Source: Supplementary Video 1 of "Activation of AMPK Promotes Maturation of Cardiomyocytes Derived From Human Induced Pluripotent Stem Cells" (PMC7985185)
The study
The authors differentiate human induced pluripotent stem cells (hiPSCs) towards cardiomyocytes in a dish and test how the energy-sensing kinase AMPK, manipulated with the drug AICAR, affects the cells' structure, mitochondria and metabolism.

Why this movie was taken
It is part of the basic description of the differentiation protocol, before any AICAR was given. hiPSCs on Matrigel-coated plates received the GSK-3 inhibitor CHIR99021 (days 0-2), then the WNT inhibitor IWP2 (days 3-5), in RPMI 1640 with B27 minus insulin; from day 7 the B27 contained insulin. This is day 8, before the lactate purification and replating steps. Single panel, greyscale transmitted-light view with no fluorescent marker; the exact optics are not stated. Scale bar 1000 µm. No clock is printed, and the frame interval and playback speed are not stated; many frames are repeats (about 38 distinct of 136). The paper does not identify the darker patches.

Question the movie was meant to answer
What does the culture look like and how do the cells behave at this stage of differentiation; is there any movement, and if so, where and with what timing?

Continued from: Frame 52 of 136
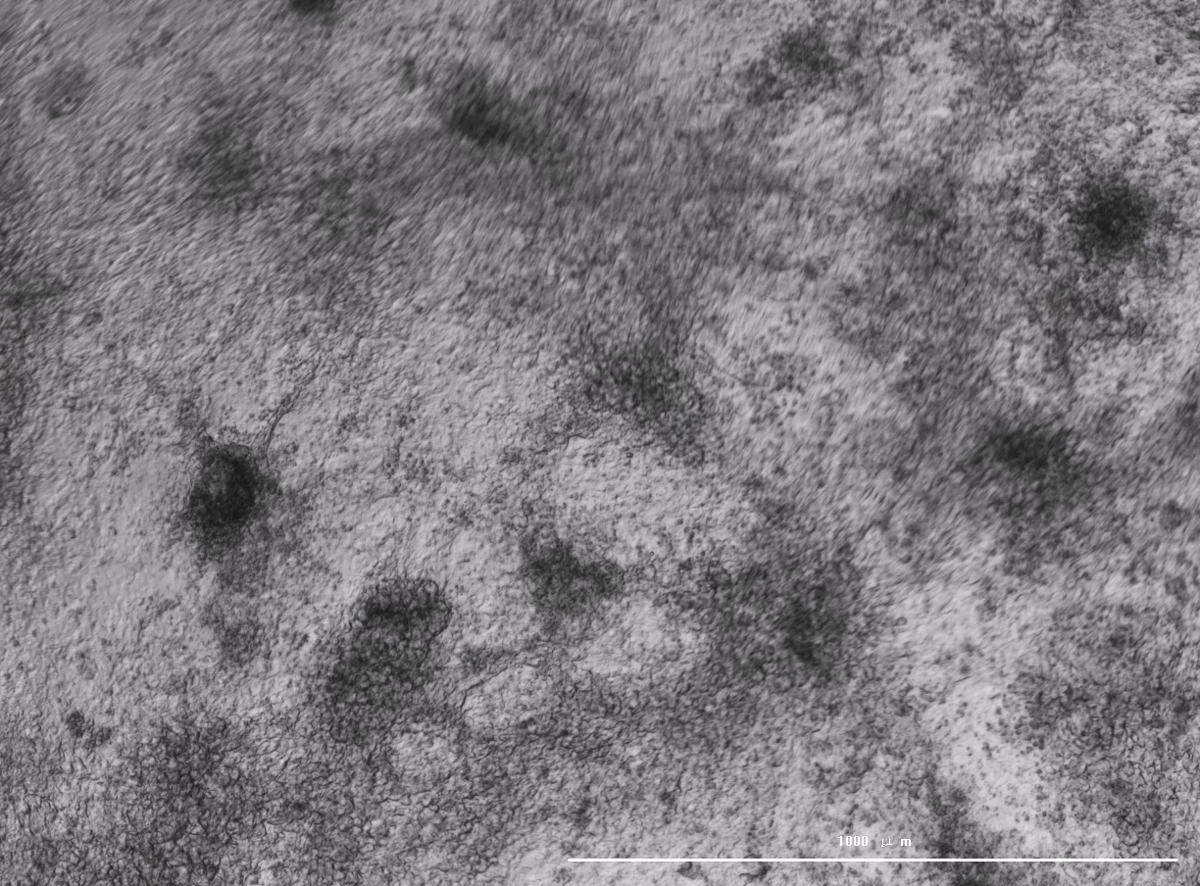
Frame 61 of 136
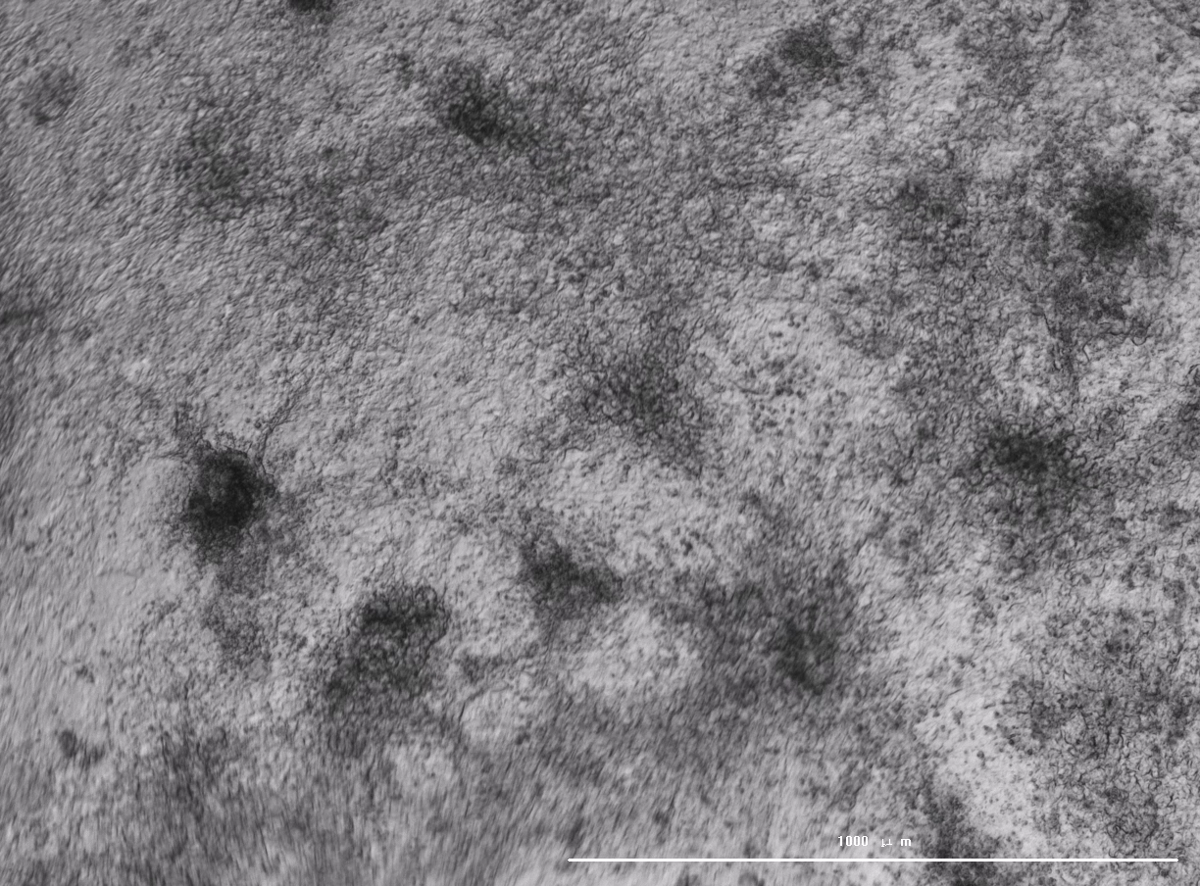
The cardiomyocytes start a fourth beat after another diastolic interval, about 15 file frames after the last onset, so the pacemaking remains regular. The upper sheet settles first, and crisp cells then creep slowly back, the central-lower patch by about 25 µm, until the newest distinct image.

This image appears to catch the contraction earlier than before. Cells along the lower margin are drawn into long streaks, and the small lower-left clump has moved about 12 µm toward the lower edge, roughly half of its usual upstroke. The central-lower patch moves just under 10 µm, a small part of its own upstroke, and the central and right-hand patches are still sharp and nearly in place. The pull therefore reaches the lower margin first, strengthening the view that the main shortening tissue lies along or beyond it; electrical spread and mechanical pull could both carry motion inward.

Left-margin cells smear in the same image, so that edge joins early, as it did when it recoiled in the last beat. The left clump stays anchored.

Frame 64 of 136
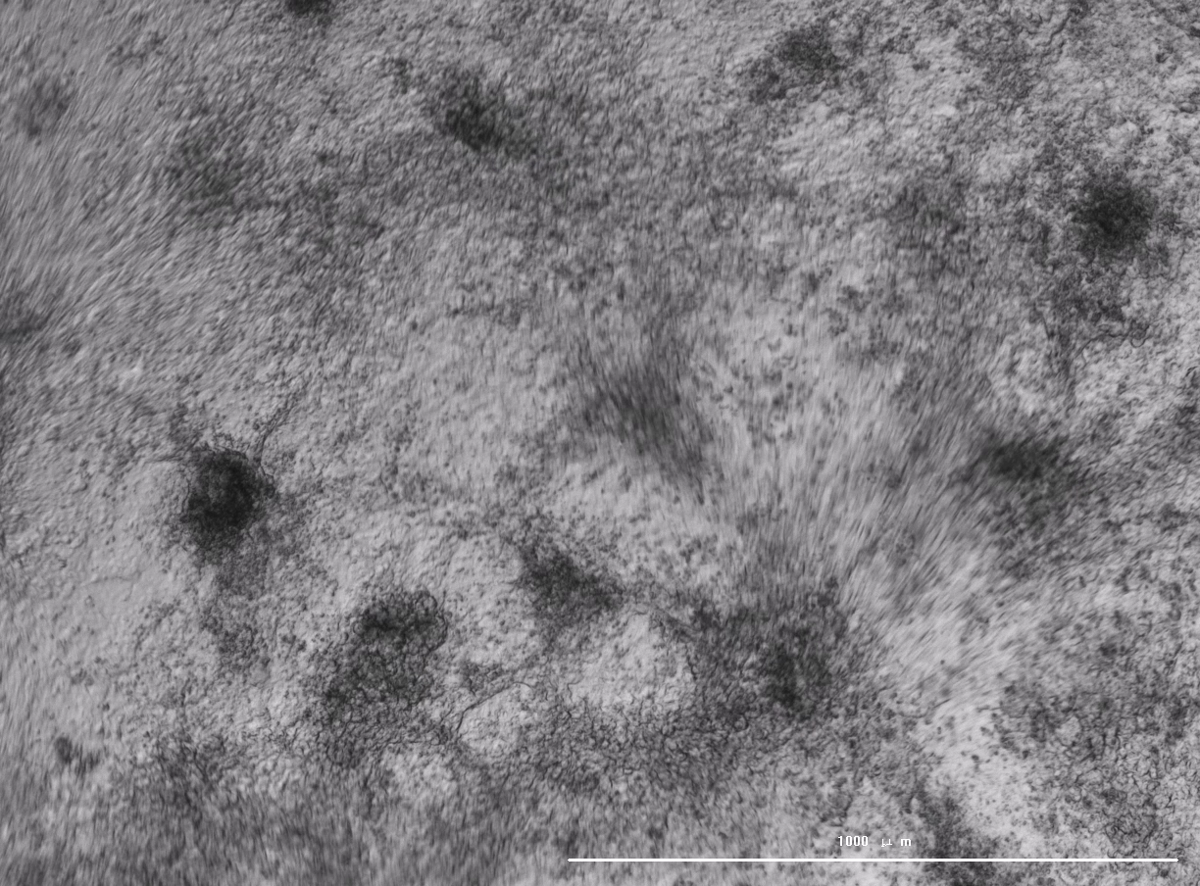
The contraction that began along the lower margin has travelled inward, and tissue at the central-lower patch is now near peak shortening. The patch has moved a further 40 µm toward the lower left and its cells are mostly sharp, while those above and to its right form a fan of streaks converging on it. The central patch follows by some 20 µm and the right-hand patch by about 15 µm, so the tissue between the latter and the central-lower patch is stretched by roughly 20 µm. It is probably passive or activated late, with sarcomeres not yet opposing the pull.

Tissue just below the patch has moved almost as far as the patch itself and is slightly compacted. This qualifies my view that the main shortening tissue lies along or beyond the lower edge: cardiomyocytes in or just below the patch may contract too, slightly later. Upper-left cells smear and shift about 20 µm outward, while the lower-left clump has advanced only some 10 µm more, so it is probably at its turning point. The threads sharpen again, and the left clump stays anchored. Delayed excitation and elastic transmission both still fit.

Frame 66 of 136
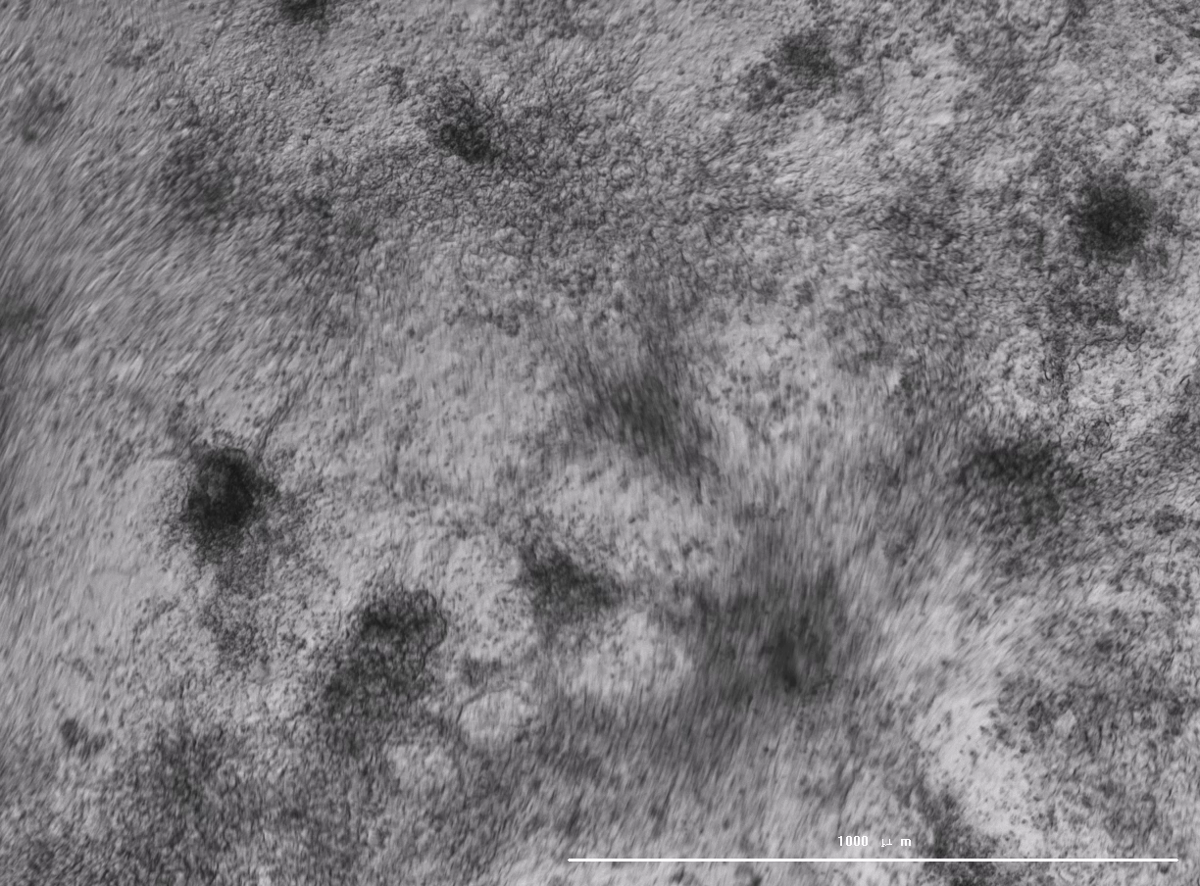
Relaxation starts in the lower sheet while the upper and right-hand tissue is still reaching its peak excursion, repeating the phase delay of the last beat. The central-lower patch springs back about 30 µm toward the upper part of the field and blurs along with the tissue below it. The small lower-left clump also returns by about 30 µm, and left-margin cells begin to move back inward. Falling Ca2+ is probably releasing cross-bridges there.

Meanwhile the right-hand patch moves a further 15 µm or so the opposite way and sharpens. The upper-centre patch sharpens too after shifting about 25 µm toward the lower left, and upper-left tissue away from the margin is still moving outward. The stretch I described between the right-hand and central-lower patches is therefore closing from both ends. Late-activated cardiomyocytes shortening there would do this, but so would passive tissue giving back stored tension.

The central patch hardly moves despite its streaks, so it may be reversing within this interval. The left clump stays anchored.

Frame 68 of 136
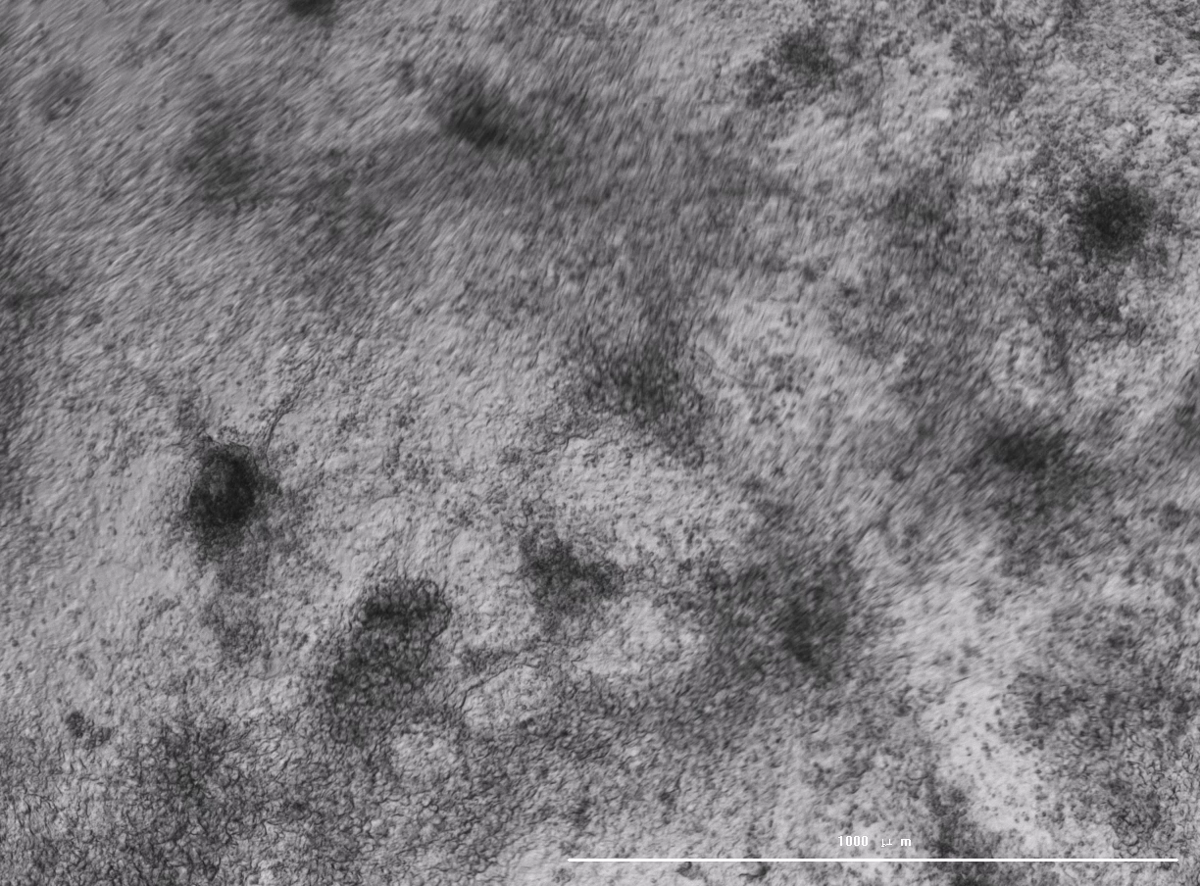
The whole sheet is now relaxing, with the upper and right-hand tissue joining one distinct image after the lower sheet let go. The central-lower patch returns another 45 µm or so toward the upper right and its cells become much clearer. Lower-left cells are crisp and their clump moves only some 10-15 µm more, so active tension there has probably largely gone.

Upper-left tissue reverses from outward to inward movement by about 45 µm, the upper-centre patch by about 30 µm, and the right-hand patch by about 30 µm, all heavily streaked. The central patch recoils almost 40 µm, which supports the guess that it was turning back in the last interval.

This delay matches the previous beat, so it is probably a stable tissue property. Later Ca2+ decline in later-activated cardiomyocytes would explain it, as would slow viscoelastic return of passive tissue. The left and upper-right clumps remain almost still, so cells move around fixed points rather than with the dish.

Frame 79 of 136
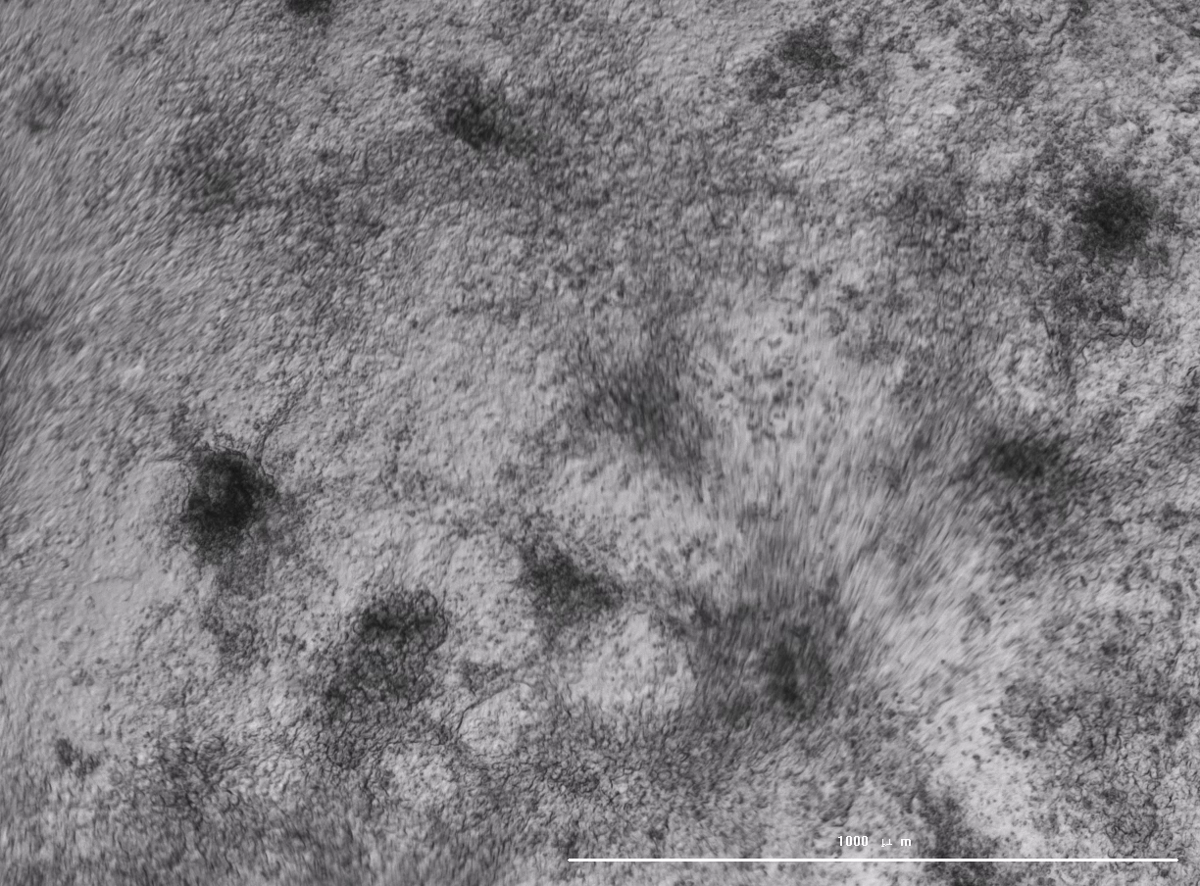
The cardiomyocytes finish relaxing, pass through diastole and fire a fifth beat. Upper-sheet cells are again among the last to sharpen. The crisp sheet then creeps back as after each earlier beat, the central-lower patch by about 30 µm, until one distinct image catches that patch moving about 40 µm more toward the lower edge. This onset appears about 18 file frames after the last one only because that beat was caught early in its upstroke and this one late. Placed on a common cycle of 16 file frames, the movements of all five beats fall on one curve, so the pacemaker has not slowed.

The streaks are strongest above the patch, where a fan converges on it, while cells just below look fairly crisp. Those cells have nevertheless moved almost as far as the patch, so they are probably pausing at their turning point. Their sharpness therefore cannot place the shortening in the patch itself; pull from along or beyond the lower edge remains possible. Lower-left cells have also reached about the end of their movement, left-margin cells smear, and the right-hand patch has moved only some 10-15 µm. The lower margin leads and the upper and right-hand sheet follows, which fits shared excitation of coupled tissue, but is not an electrical measurement.

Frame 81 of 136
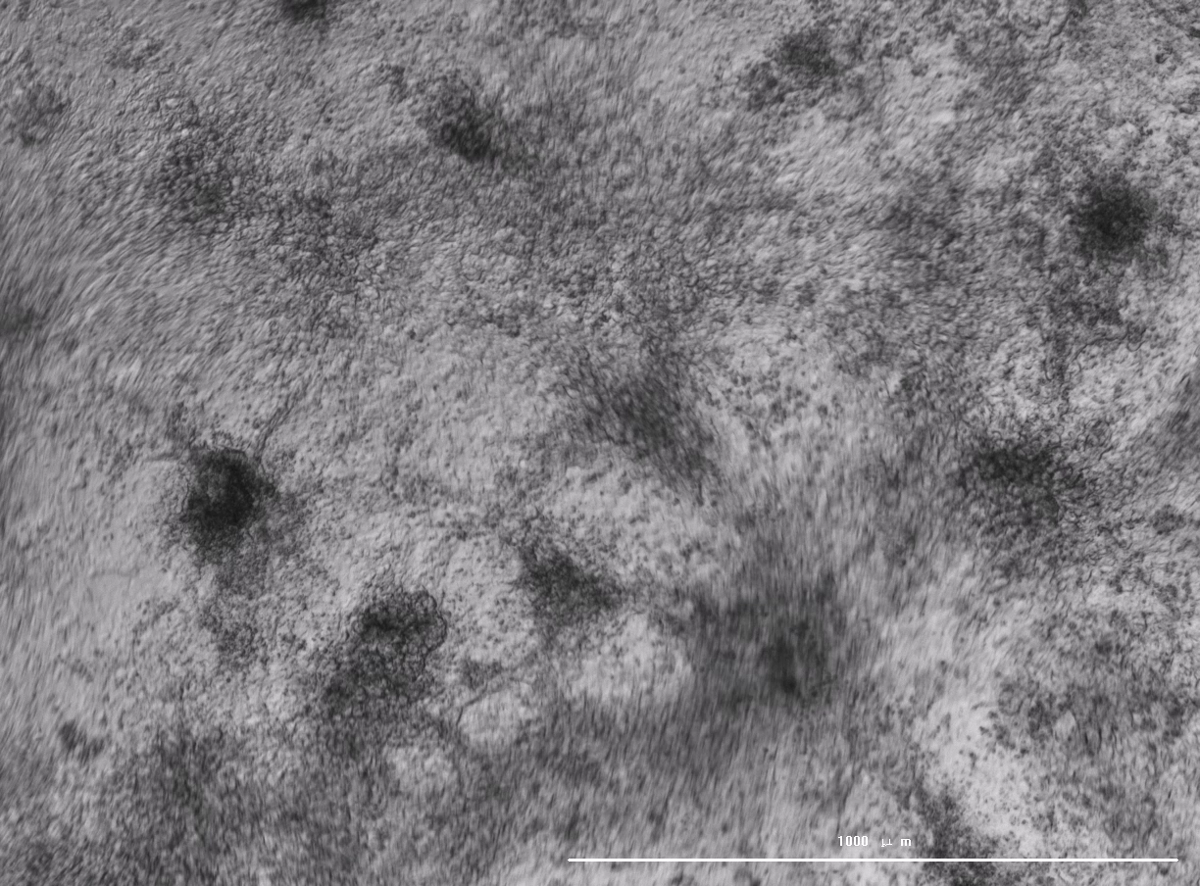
The recording has returned to its first image, so this step does not show the fifth beat continuing. The sheet is exactly as at the start, down to individual motion streaks: the central-lower patch is displaced by about 30 µm in the contracting direction and heavily blurred, the right-hand patch is fairly sharp near its peak excursion, and lower-left cells are streaked. The apparent change since the last image, with the central-lower patch and lower-left clump springing back, comes from this restart and cannot be counted as relaxation of the fifth beat.

The image can now be placed in the cycle. Across the beats already seen, this combination occurs just after peak shortening, when the lower sheet has started to release but the upper and right-hand sheet has not. The movie therefore opened during recoil from a beat whose onset was not recorded, as suspected then. The restart looks seamless because the recorded images span almost exactly five beat periods, which is itself a sign of how regular the pacemaking is. It adds no new beat and no new evidence on conduction, Ca2+ or cell type.

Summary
This day 8 culture already contains beating cardiomyocytes, linked into a sheet. They probably depolarise spontaneously, Ca2+ drives sarcomere shortening, and gap junctions plus tissue tension carry excitation and pull to their neighbours; neither Ca2+ nor voltage was measured. After recoil from an earlier beat (frames 1-3), five contractions begin near frames 14, 30, 46, 61 and 79. In each, movement starts along the lower margin and lower left and reaches the upper and right-hand sheet about a fifth of a cycle later. The central-lower patch moves most, about 80 µm from end to end, toward the lower edge; upper-left and left-margin cells move outward, and central and right-hand tissue is drawn in later. Recoil of the lower sheet is seen around frames 19, 34, 50 and 66, before the upper sheet has turned back. It carries the central-lower patch almost 30 µm past its pre-beat position, and the crisp sheet then creeps slowly back until the next beat. The left and upper-right clumps stay nearly fixed.

Frame 81 is the first image again and the file repeats from there, so the fifth beat's relaxation is not shown and later frames add no new beats.

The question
The movie partly answers the question. It clearly shows a confluent, uneven sheet with regular, repeated movement across most of the field, largest at the central-lower patch and in the upper-left corner, and earliest along the lower margin. Onsets are separated by 16, 16, 15 and 18 file frames, but this unevenness is only sampling: all five beats fall on one curve with a period of 16.0 file frames, or 7.2 distinct images. Fixed clumps rule out dish movement. Spontaneous cardiomyocyte beating is by far the likeliest cause. The movie cannot give beats per minute, electrical conduction speed or the cell type of any patch, nor separate contracting cells from passively dragged ones.

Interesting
1. The upstroke sweeps from the lower margin to the upper sheet, and lower tissue recoils while the upper sheet is still near its peak (frames 34, 50 and 66). The lag is clear, about 0.16 of a cycle per millimetre; its cause is not. At the 9-11 cm/s measured in paced hiPSC-cardiomyocyte monolayers [PMC7844414], such a lag would require a beat every 60 ms or so, which is implausible. The movement therefore probably reflects much slower conduction in young, patchy tissue, late local force, or viscoelastic drag. In other hiPSC-cardiomyocyte sheets, the order of contraction need not follow that of excitation [PMC7511828]. Voltage and Ca2+ mapping, with and without blebbistatin, would separate these.

2. The sheet overshoots on recoil and then drifts back during diastole. The movement is certain; my guess is that late-contracting neighbours pull the lower tissue past rest, or that matrix settles slowly. A wider field would show whether tissue outside the view shortens then, and stopping contraction would reveal the true rest position.

3. The dense left and upper-right clumps move less than about 10 µm within beating tissue. Whether they are non-cardiac, dying or firmly anchored is unknown. Troponin T, lineage and viability staining would identify their cells, and traction-force microscopy would test anchoring. Following them through lactate selection would show whether they survive.

